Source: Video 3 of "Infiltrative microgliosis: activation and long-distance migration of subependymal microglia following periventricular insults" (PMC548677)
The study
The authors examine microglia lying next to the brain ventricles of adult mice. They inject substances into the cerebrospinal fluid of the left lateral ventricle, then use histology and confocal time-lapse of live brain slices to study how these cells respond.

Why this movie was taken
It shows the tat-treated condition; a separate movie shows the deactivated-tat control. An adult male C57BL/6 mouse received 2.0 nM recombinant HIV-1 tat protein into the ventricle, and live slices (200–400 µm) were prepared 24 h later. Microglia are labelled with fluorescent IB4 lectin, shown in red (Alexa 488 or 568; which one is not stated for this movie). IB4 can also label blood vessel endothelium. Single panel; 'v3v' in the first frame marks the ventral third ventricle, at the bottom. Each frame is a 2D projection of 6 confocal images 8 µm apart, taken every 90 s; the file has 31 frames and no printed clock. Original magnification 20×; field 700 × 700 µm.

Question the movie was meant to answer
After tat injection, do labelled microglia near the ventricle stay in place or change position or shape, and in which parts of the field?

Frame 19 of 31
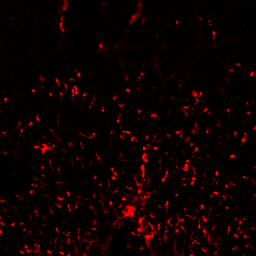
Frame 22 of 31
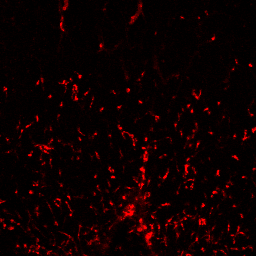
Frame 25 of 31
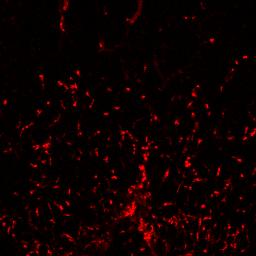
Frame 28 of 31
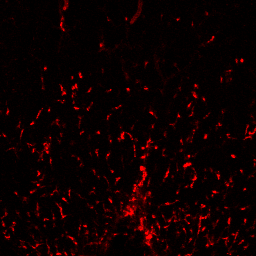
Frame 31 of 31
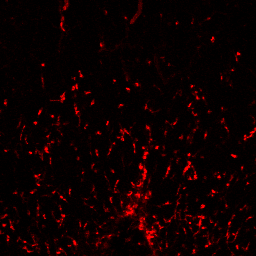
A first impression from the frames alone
Cells or processes from the opened knot repeatedly outline a closed loop around an unlabelled space. Seen: after the knot opens, fine beaded signal curves from the bright body and encloses a dark space a few tens of µm across, clearest in frames 20-23. The loop is partly broken in frames 24-28, and a triangular loop with a bright apex is present at nearly the same place in frames 30-31. The notes describe the knot opening but not the loop. Inference: microglia or macrophages may be wrapping something unlabelled, such as a neuron, a cell cluster or a damaged site. Local attraction to that object could explain why cells gathered there. A chance projection of cells at different depths could also make a loop.

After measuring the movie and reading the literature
Microglia briefly outline a dark soma-sized gap
At one place in one brain slice, made a day after HIV tat protein was injected, labelled microglia outline a dark, roughly cell-sized gap in 7 of the last 14 frames, but the flattened images cannot show whether anything is inside or whether the pieces even touch.

Whether anything is being wrapped cannot be decided from this file. Each frame flattens six planes 8 µm apart, and only IB4 is labelled; single planes and a neuronal or dead-cell dye would be needed.

What is seen is one site in one movie. A cluster of microglia right of the midline loosens during the first third. From frame 17 a bright, nearly stationary body and a beaded arc come together; in frames 20-23 they outline a gap about 16-22 µm wide, with a second small pocket below a crossing bar. In frames 24-28 only an open C remains, and in frames 29-31 a smaller triangle closes around the same spot. Signal blocks at least 75% of directions in 7 of 14 frames, in two episodes. So "repeatedly" means twice, and "closed" is generous: at stricter thresholds 3 and then 1 of 14 frames remain. Drift and repeated frames do not explain it.

Several measurements go against wrapping. The same score was already reached in 7 of 17 earlier frames, within the crowded knot. Labelled material lay over the gap in frames 1-7. The gap is no clearer over time than ordinary tissue. Near-complete loops per frame are no commoner than in shuffled cells, although looser ones are, mostly at the midline.

Others go against simple chance. Overlays of independent halves of the movie match the site in 3-5% of runs at thresholds 55-85, though in 21% at the strictest; the site was picked because it looked like a loop, so this is weak. None of 16 other stationary bright spots had a persistent loop, so a stationary neighbour alone does not usually make one.

Other movies barely help. The deactivated-tat control has too few labelled cells to test it. In the hippocampal movie one isolated object makes a C or ring-like outline, so such a shape needs neither tat nor a cluster.

The paper neither mentions nor plots the loop; all five figures were opened, and the tat time-lapse in Figure 5 comes from another movie. Reversible envelopment of neurons by mobile microglia is known in prion-infected slices, and 24 h after tat microglia ensheathe dendrites in fixed tissue. At most the setting would be new.

My judgement (inference): about 60% rearrangement of neighbouring cells in projection, 28% partial wrapping of an unlabelled cell.

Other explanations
1. Partial, reversible wrapping of an unlabelled cell by one or more activated microglia: about 28%. For: soma-sized inside (16-22 µm), two episodes in 14 frames at one place, mildly rare, 0 of 16 other stationary spots do it; reversible envelopment is documented in prion-infected slices. Against: no z data or dye; signal over the gap in frames 1-7, though it could be at another depth.
2. Microglia following an unlabelled or bleached vessel or other fixed boundary: about 8%. For: IB4 vessels fade in the control. Against: no linear vessel at the site, and arcs and bar move.
3. Noise, compression or drift: about 4%. Against: coherent over several frames, drift ~2 px. For: dim segments carry part of the outline.

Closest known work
Nearest: PMC12157537 (passages opened; published version PMC12782555 seen only in search). Same: mobile reactive microglia in acute slices, partial or full reversible envelopment of a soma, sometimes two cells on one neuron. Differs: prion disease, minutes to hours, and the enclosed neuron is shown. Left as new here: at most the setting (tat, periventricular, within minutes), at one site and without showing a target.
PMC3398896 (passages opened): migrating microglia surround PI-positive neurons, which vanish; target labelled. It cites Petersen and Dailey 2004 for the same behaviour (not opened).
PMC4916329 (passages opened): processes repeatedly wrap swollen axons; smaller targets.
PMC3166280 (passages opened): 24 h after tat in mouse hippocampus, microglia ensheathe dendrites and engulf leukocytes; fixed tissue.
PMC2829570 (abstract only): microglial response around neuron bodies.

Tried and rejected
Topological hole count: missed the loop visible by eye, discarded. First two overlay nulls: they often carried the real loop over intact (P mostly .65-1; .26 at the loosest cut-off, threshold 95), and the first could bring midline knot cells into the tested area; replaced by the null with the site cut out. My earlier idea that a stationary body explains the recurrence: not supported, 0 of 16 other stationary spots had a persistent loop. Never-visited dark area in frames 18-31: ordinary, 13.5% of the comparison band is at least as clear, so no sign of an excluded object. Automatic ring search in S5 and S2: dominated by the crowded edge.

